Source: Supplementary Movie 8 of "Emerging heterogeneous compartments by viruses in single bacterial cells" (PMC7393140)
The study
The authors use live-cell and fixed-cell fluorescence microscopy to study where phage lambda DNA, transcripts, virus assembly and host components are located inside single infected E. coli cells.

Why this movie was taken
It belongs to the experiments that follow phage and bacterial DNA together. An E. coli cell (strain LZ1643) was infected with reporter phage λLZ1629 and filmed on an agarose pad at 30 °C. Four panels, left to right: Merge, attB, Replicated DNA, Capsid, each over phase contrast. Yellow: LacI-EYFP bound to a lacO array at the bacterial attB locus, marking one site on the bacterial chromosome. Red: TetR-mCherry, which binds tetO arrays in the phage genome; unbound TetR gives a diffuse background. Blue: gpD-mTurquoise2, a phage capsid protein reporting the lytic pathway. Images were taken every 5 min; the printed clock runs from 0 to 105 min. The file has more frames than time points, so some may be repeats or blends. The length of the scale bar is not stated for the movie (2 µm in the paper's figures).

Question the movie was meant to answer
Where are the bacterial attB locus, the phage DNA and the capsid protein within an infected cell, and how do their positions and signals change over time?

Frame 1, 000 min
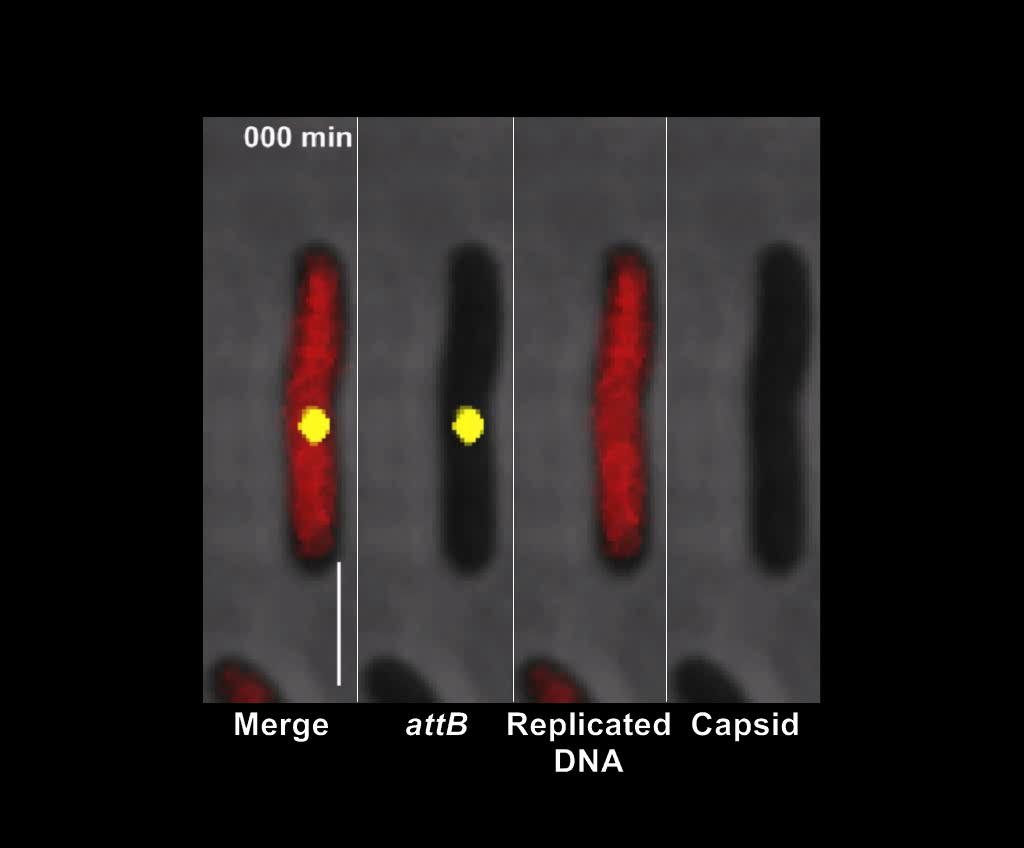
The E. coli cell is at the start of an infection, with its chromosome marked at one site and no sign yet of phage DNA accumulation or late gene expression. Phage lambda injects linear DNA that circularises and then commits to one of two fates. In lysogeny, the phage integrase recombines its DNA into the chromosome at attB. In lysis, the phage replicates, the antiterminator Q switches on late genes, and heads are built and filled before the cell bursts. The three reporters follow these steps: LacI-EYFP marks attB, TetR-mCherry gathers where tetO-bearing phage genomes lie, and gpD-mTurquoise2, a late protein that stabilises the head shell during packaging, reports lytic commitment.

At 0 min attB forms a single focus near mid-cell, so the locus is either unduplicated or has sister copies too close to resolve. TetR is spread through the cytoplasm without a distinct focus, much as in the neighbouring cell at the edge. Most of it is therefore probably unbound, although one injected genome could be hidden in that background. Capsid signal is absent, as expected before late transcription. The movie can now test whether phage DNA accumulates near attB or elsewhere, and where capsid protein appears relative to it.

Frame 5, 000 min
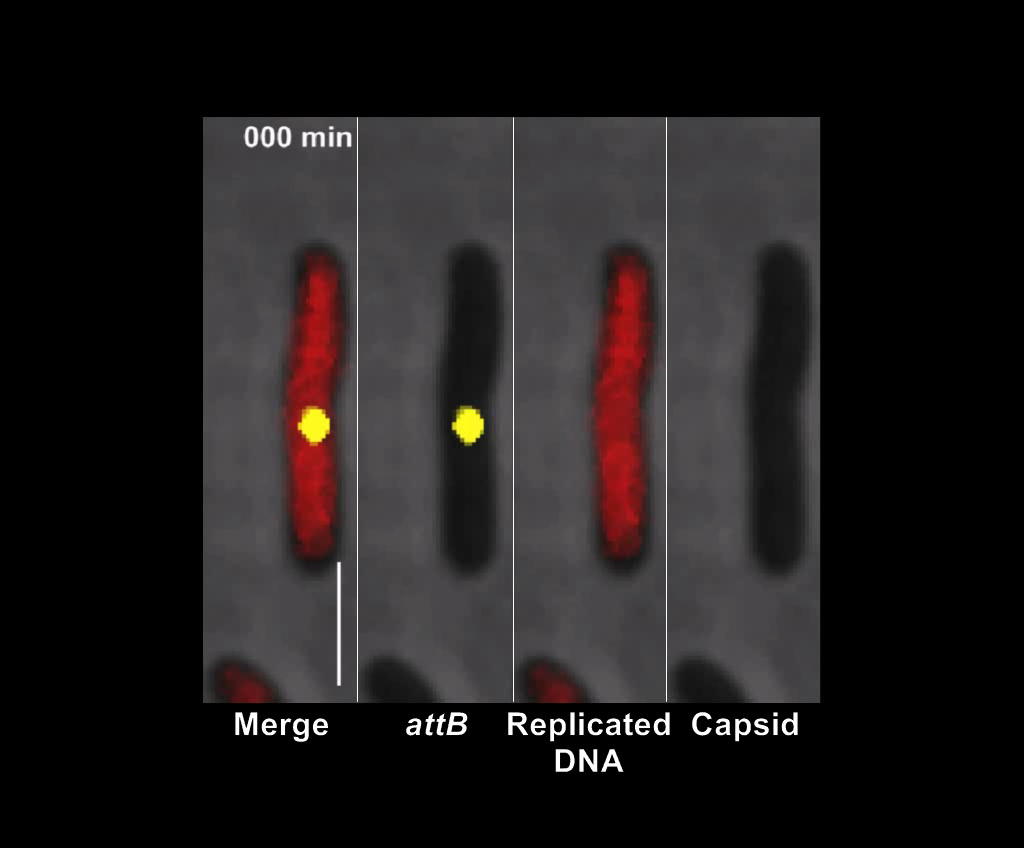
The infected cell has not visibly changed, because the clock still reads 0 min and this is the same time point shown again. attB remains a single focus near mid-cell, TetR is still diffuse without a distinct phage DNA focus, and capsid signal is still absent. The lack of change therefore says nothing about how fast the phage is acting or whether attB is held in place; the first real test comes with the 5 min image.

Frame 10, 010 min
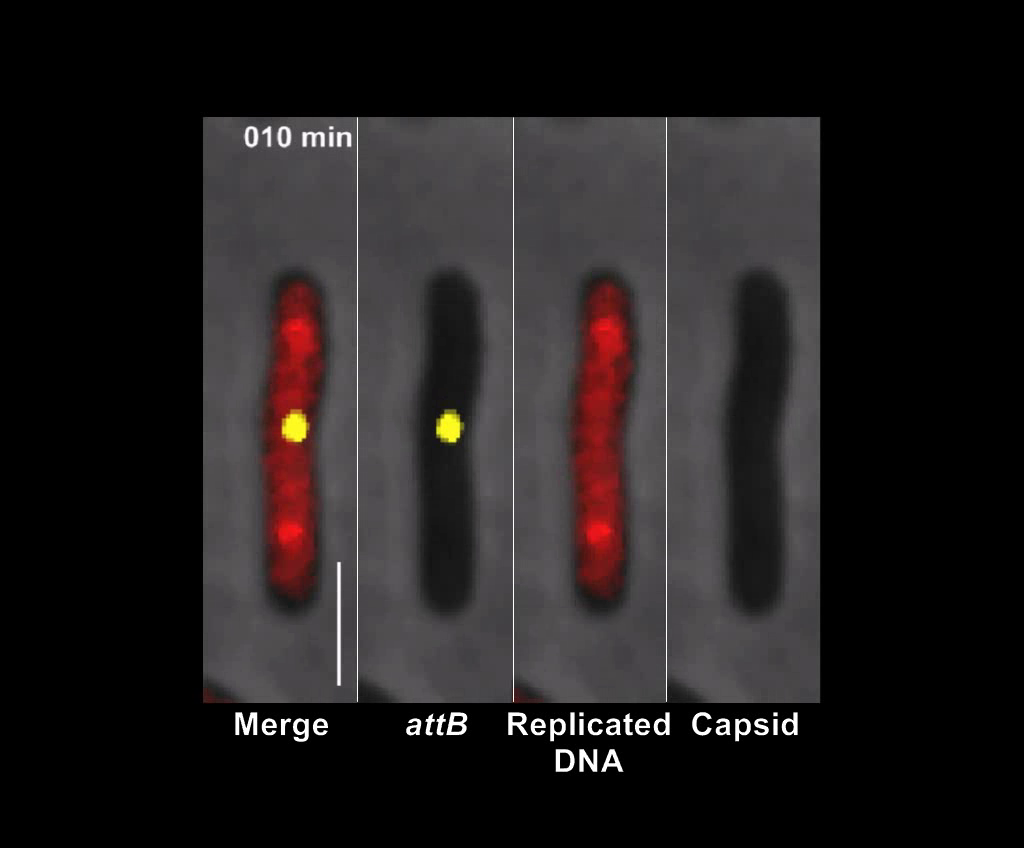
The phage DNA is now gathering into distinct sites, and these lie away from attB. TetR first brightens near one pole at 5 min, and by 10 min it forms two clear foci, one in each half of the cell, with attB between them near mid-cell. Bound TetR is therefore rising above the unbound pool, probably because tetO-bearing genomes are beginning to replicate. A single genome becoming fully occupied by TetR could also contribute. Two separate sites could mean that two phages entered and each seeded its own, or that copies of one genome moved apart; these images cannot decide.

attB remains one focus and shifts modestly around mid-cell, so the chromosome is not immobile, but the locus has not joined either phage site. The cell has lengthened slightly, so the host is still growing. Capsid signal is still absent, so late expression is not yet detectable and the lytic decision remains unreported.

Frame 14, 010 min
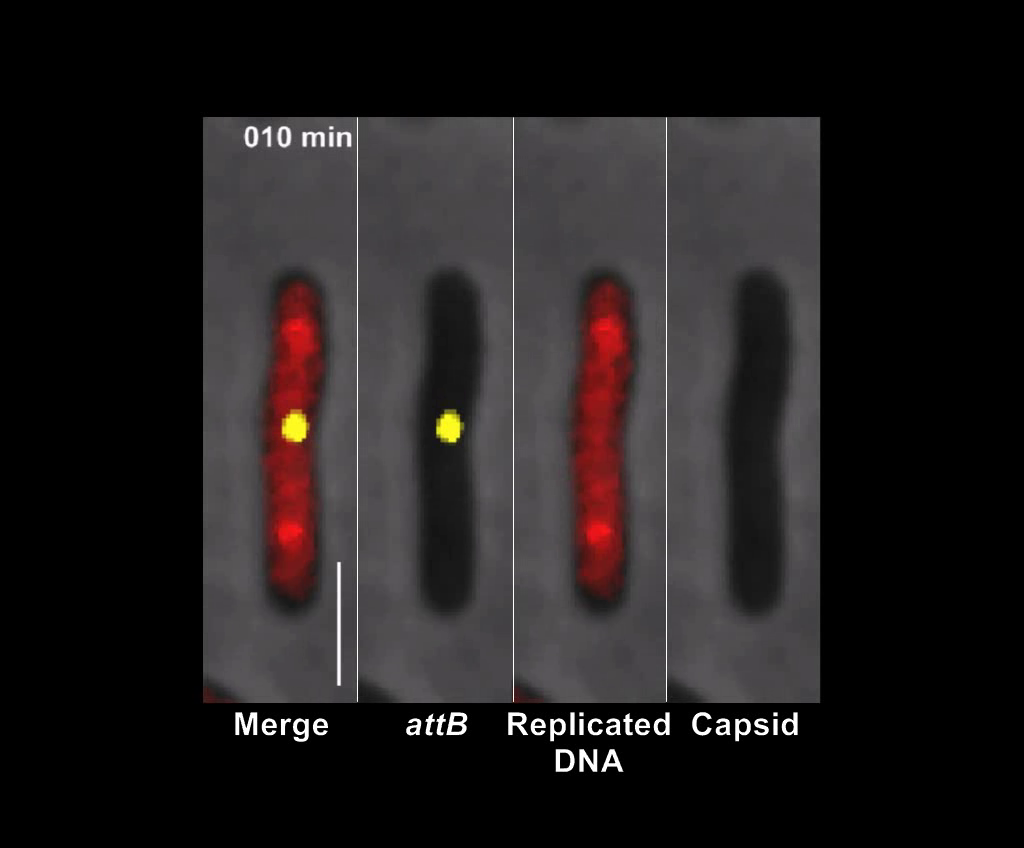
The infected cell has not visibly changed, because the clock still reads 10 min and this is the same time point held on screen. The two phage DNA sites, the single attB focus between them and the absence of capsid signal are all as before, so the unchanged positions are not evidence that the phage DNA or attB is anchored.

The two TetR foci do differ in form: the one in the half where attB lies slightly nearer is broader and less sharply bounded, while the other is compact. The broader site may hold a few genome copies that are loosely spread, or one that moved during the exposure, but a single time point cannot separate these. If the phage is replicating, the 15 min image should show one or both sites gaining TetR signal relative to the unbound pool.

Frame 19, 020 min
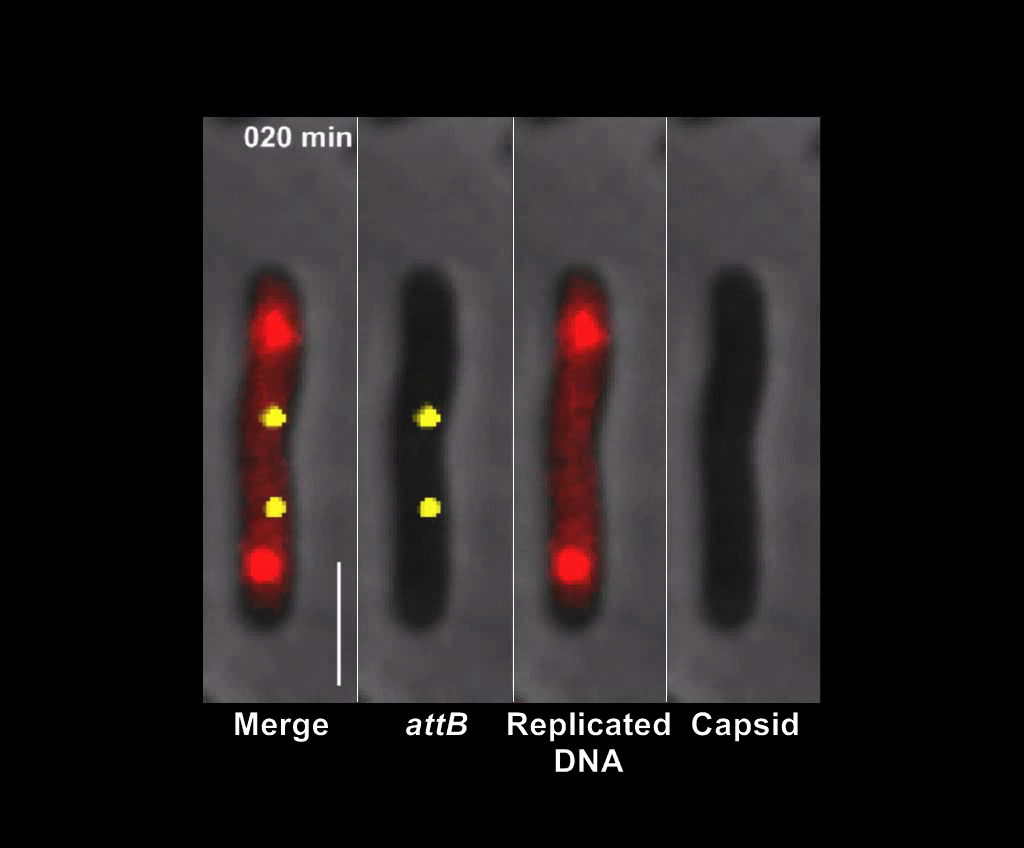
The phage is now replicating strongly at both sites while the host still separates its own chromosome copies. The two TetR foci brighten at 15 min and again by 20 min, as TetR in the cytoplasm between them dims. This suggests that new tetO-bearing genomes are drawing down the free TetR pool, though bleaching may add to the dimming. Continued growth at both sites makes full occupancy of a single genome an unlikely explanation. Phage DNA also stays clustered rather than filling the cell, so new copies probably remain near where they are made.

attB resolves into two foci by 15 min, which move farther apart by 20 min, each still on the mid-cell side of a phage cluster. Sister loci have probably lost cohesion, whether duplicated recently or already present within the earlier single focus. The cell lengthens slightly, so early infection has not halted growth or segregation. Capsid protein is still undetectable: DNA accumulation precedes visible late expression here, and lytic commitment remains unreported.

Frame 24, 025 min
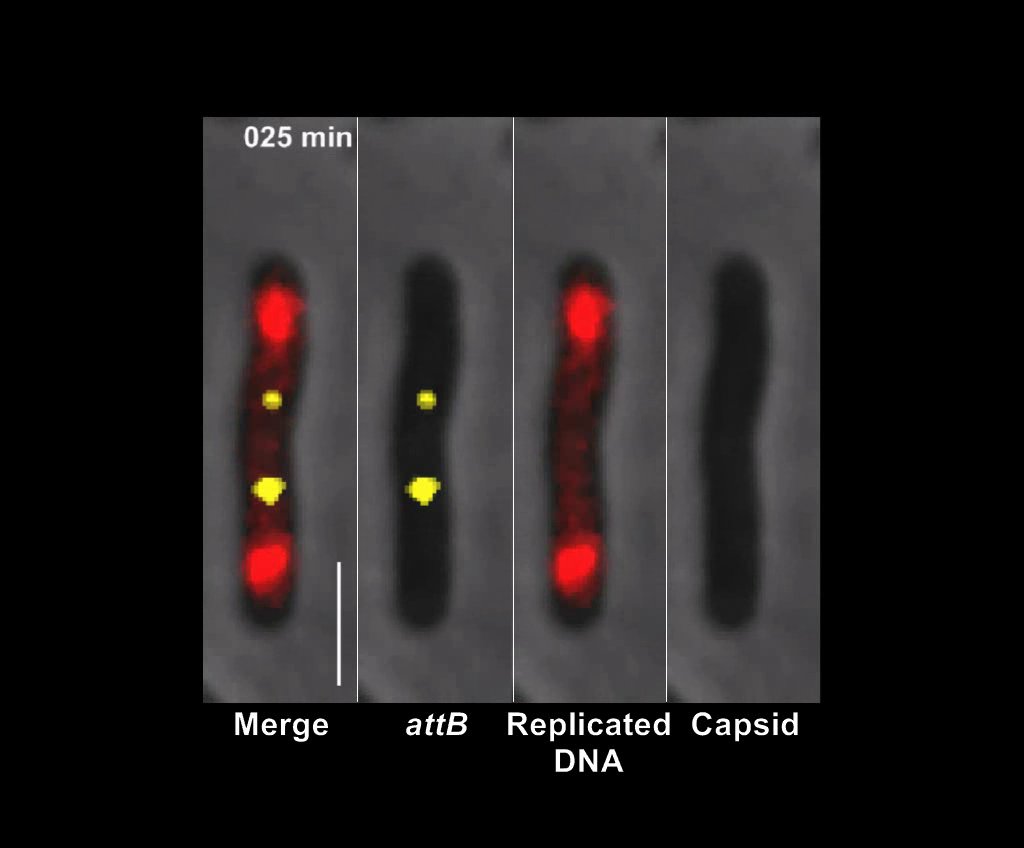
The phage continues to replicate in two separate compartments, while the pair of attB loci has stopped separating. Both TetR clusters are broader than at 20 min, and the cytoplasm between them has dimmed further, most clearly around mid-cell. More tetO-bearing genomes are probably holding the reporter in the clusters. The remaining TetR near them looks patchy, which might be stray phage genomes or free TetR made uneven by the nucleoid.

The attB foci keep nearly the same spacing but shift together, so the pair is now centred near mid-cell, and one locus has moved away from its neighbouring phage cluster. Host DNA therefore remains mobile without being drawn into the phage sites. One attB focus is now larger and brighter and the other fainter; the brighter one may contain unresolved sister copies, though a focus difference could do the same. The cell still lengthens slightly. Capsid protein remains undetectable, so genome amplification continues to run ahead of any visible late expression.

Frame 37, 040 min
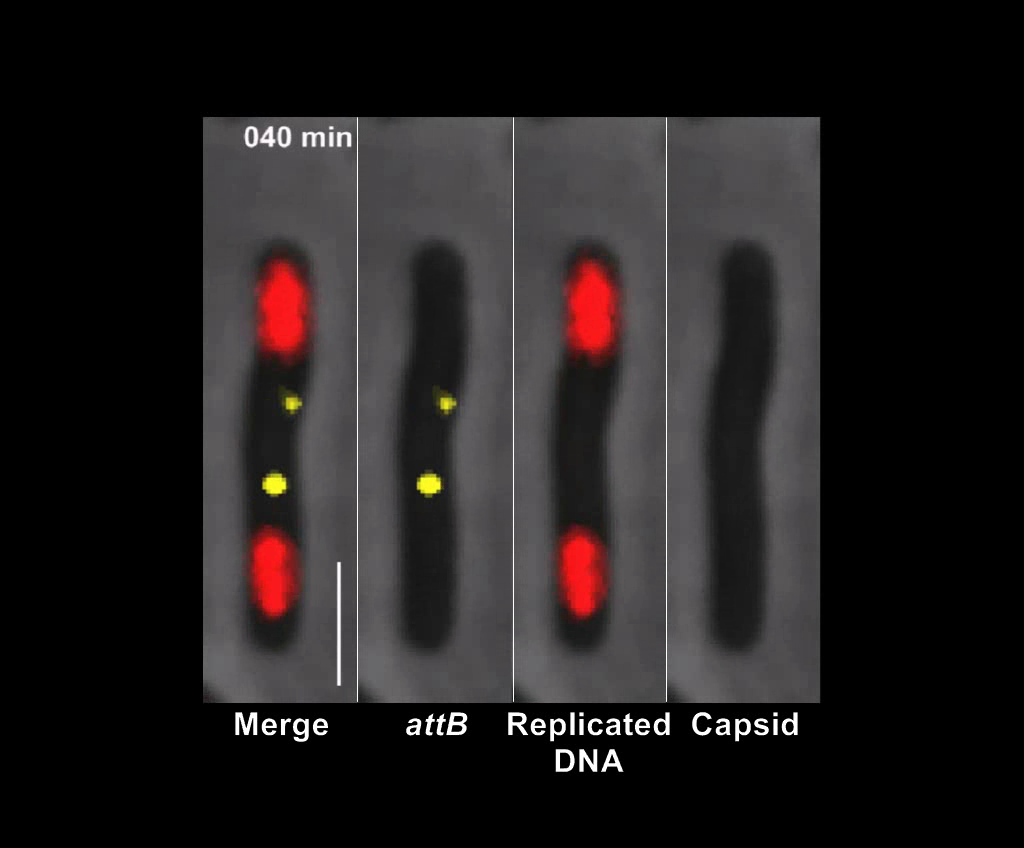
The phage has expanded both DNA compartments until they fill much of the cell's width, and the host's attB loci remain between them. Each TetR cluster lengthens along the cell axis, and TetR between them is almost gone by 35 min. Replicating genomes have probably titrated most of the free reporter, so TetR may now be limiting and could underreport further copies. The clusters stay separate, perhaps because the nucleoid between them and crowding limit mixing.

The attB pair spreads by about a quarter at 30 min, its widest spacing so far, then closes by about a quarter by 40 min even as the cell elongates without visible constriction. The closing coincides with a turn in the compartments: from 35 to 40 min the TetR-free central region stops widening and begins to narrow. Growth has therefore become uncoupled from steady attB separation, possibly because the advancing clusters confine the chromosome or because phage replication competes for host replication machinery. The two attB foci become similarly bright at 35 min before differing again, which weakens my earlier suggestion of unresolved sister copies and favours focus changes. Capsid protein remains undetectable, so lytic commitment is still unreported.

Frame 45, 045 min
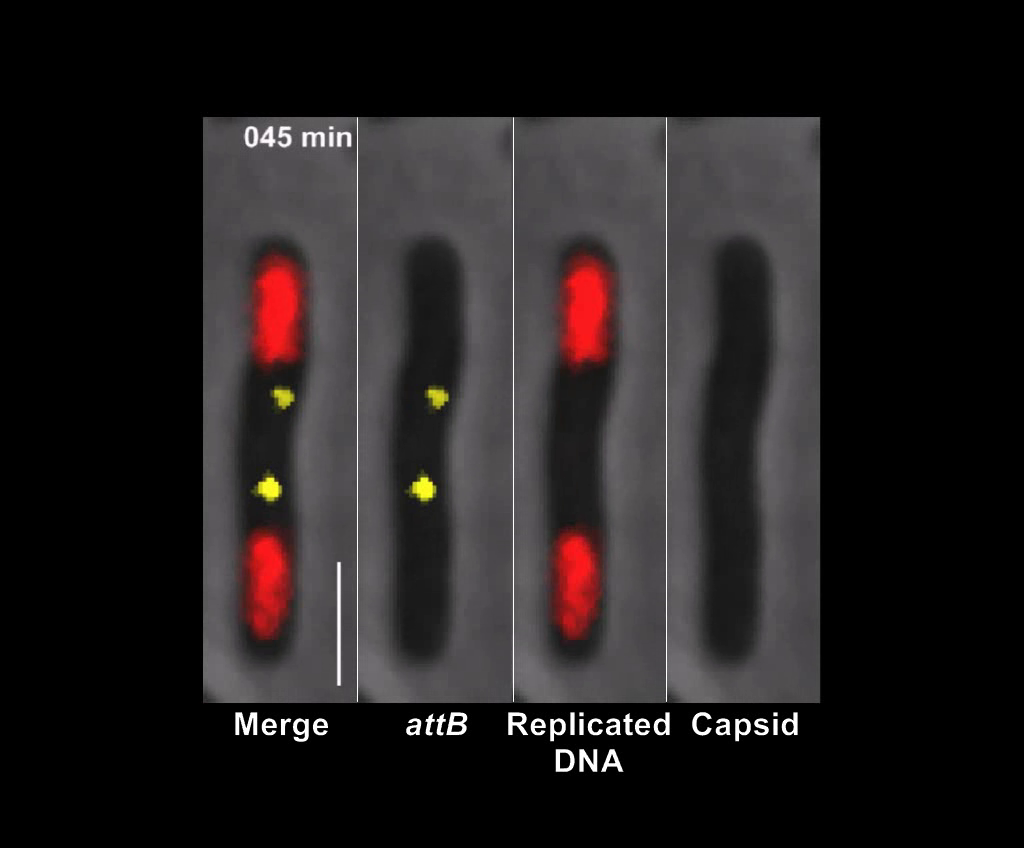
The phage DNA compartments keep enlarging, while the two attB loci move apart again. One TetR cluster lengthens by roughly a tenth and the other by about a fifth, both more than the cell's 3%. The first extends mainly toward mid-cell, closing in on its neighbouring attB locus, and the second mainly toward its pole. The second cluster also becomes dimmer and patchier as it spreads. This fits a fixed pool of TetR shared among more genomes, supporting the idea that the reporter is limiting, although DNA spreading without new synthesis, bleaching or a focus change could look similar.

The attB pair regains some of the spacing lost by 40 min, so that closing-up was at least partly reversible. The pair still sits closer together than at 30 min in a cell that is now longer, and the TetR-free region around it has narrowed slightly, so this could be chromosome motion within a space that the compartments are reducing. Both loci remain outside the phage clusters. Capsid protein is still undetectable, so lytic commitment remains unreported despite extensive phage DNA accumulation.

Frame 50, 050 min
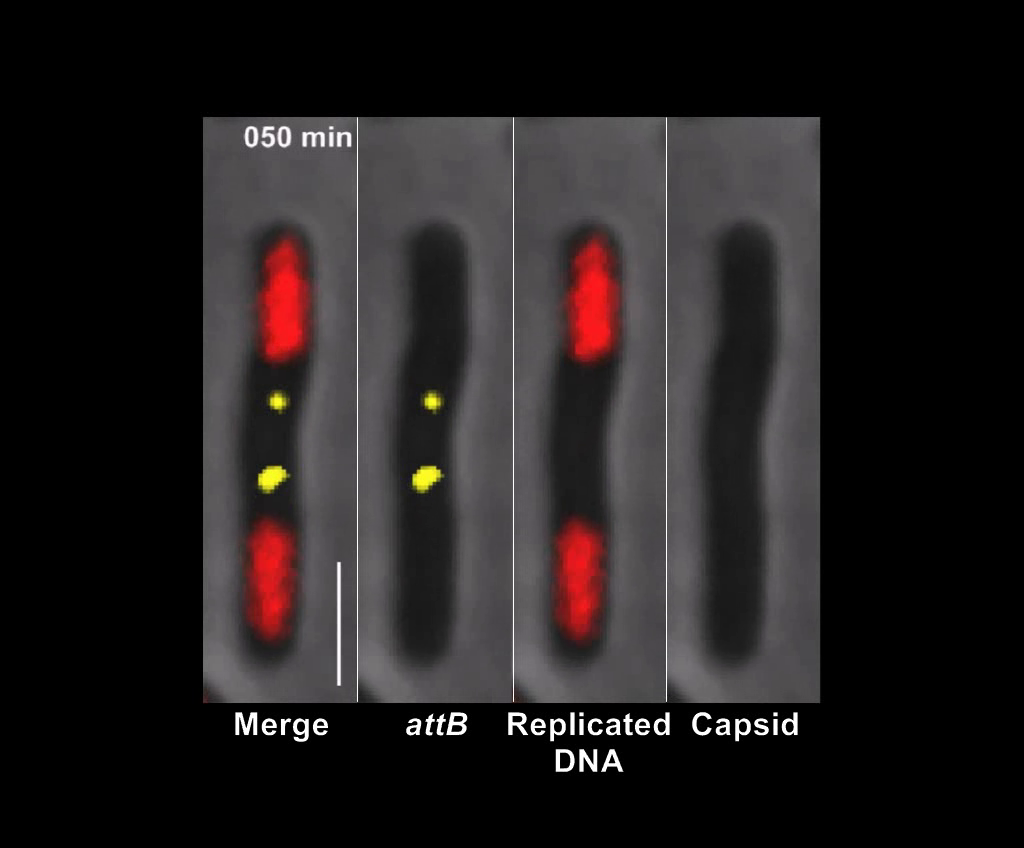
The phage DNA is spreading further within its two compartments, while the host's attB loci draw closer together again despite continued cell growth. Each TetR cluster lengthens by about a tenth, compared with about 4% for the cell. One extends poleward with a dimmer, tapered tip that keeps pace with the advancing cell end; the other spreads both ways and looks patchier. This again fits more phage genomes sharing a limited TetR pool, although existing DNA spreading into new space would look similar.

The attB pair closes by nearly a fifth in these 5 min, whereas the TetR-free region shortens by only a few per cent, so this step alone is more than the clusters' advance explains. Since 35 min, however, both have shrunk by roughly 15% while the cell grew by about 10%, and each locus remains a similar distance from its neighbouring cluster. The expanding phage DNA may therefore be slowly squeezing the host chromosome between the compartments, with random chromosome motion superimposed. The brighter attB focus is now elongated, which partly revives the idea that it contains two barely separated sister copies, though movement during exposure could also stretch it. Capsid protein remains undetectable, so lytic commitment is still unreported.

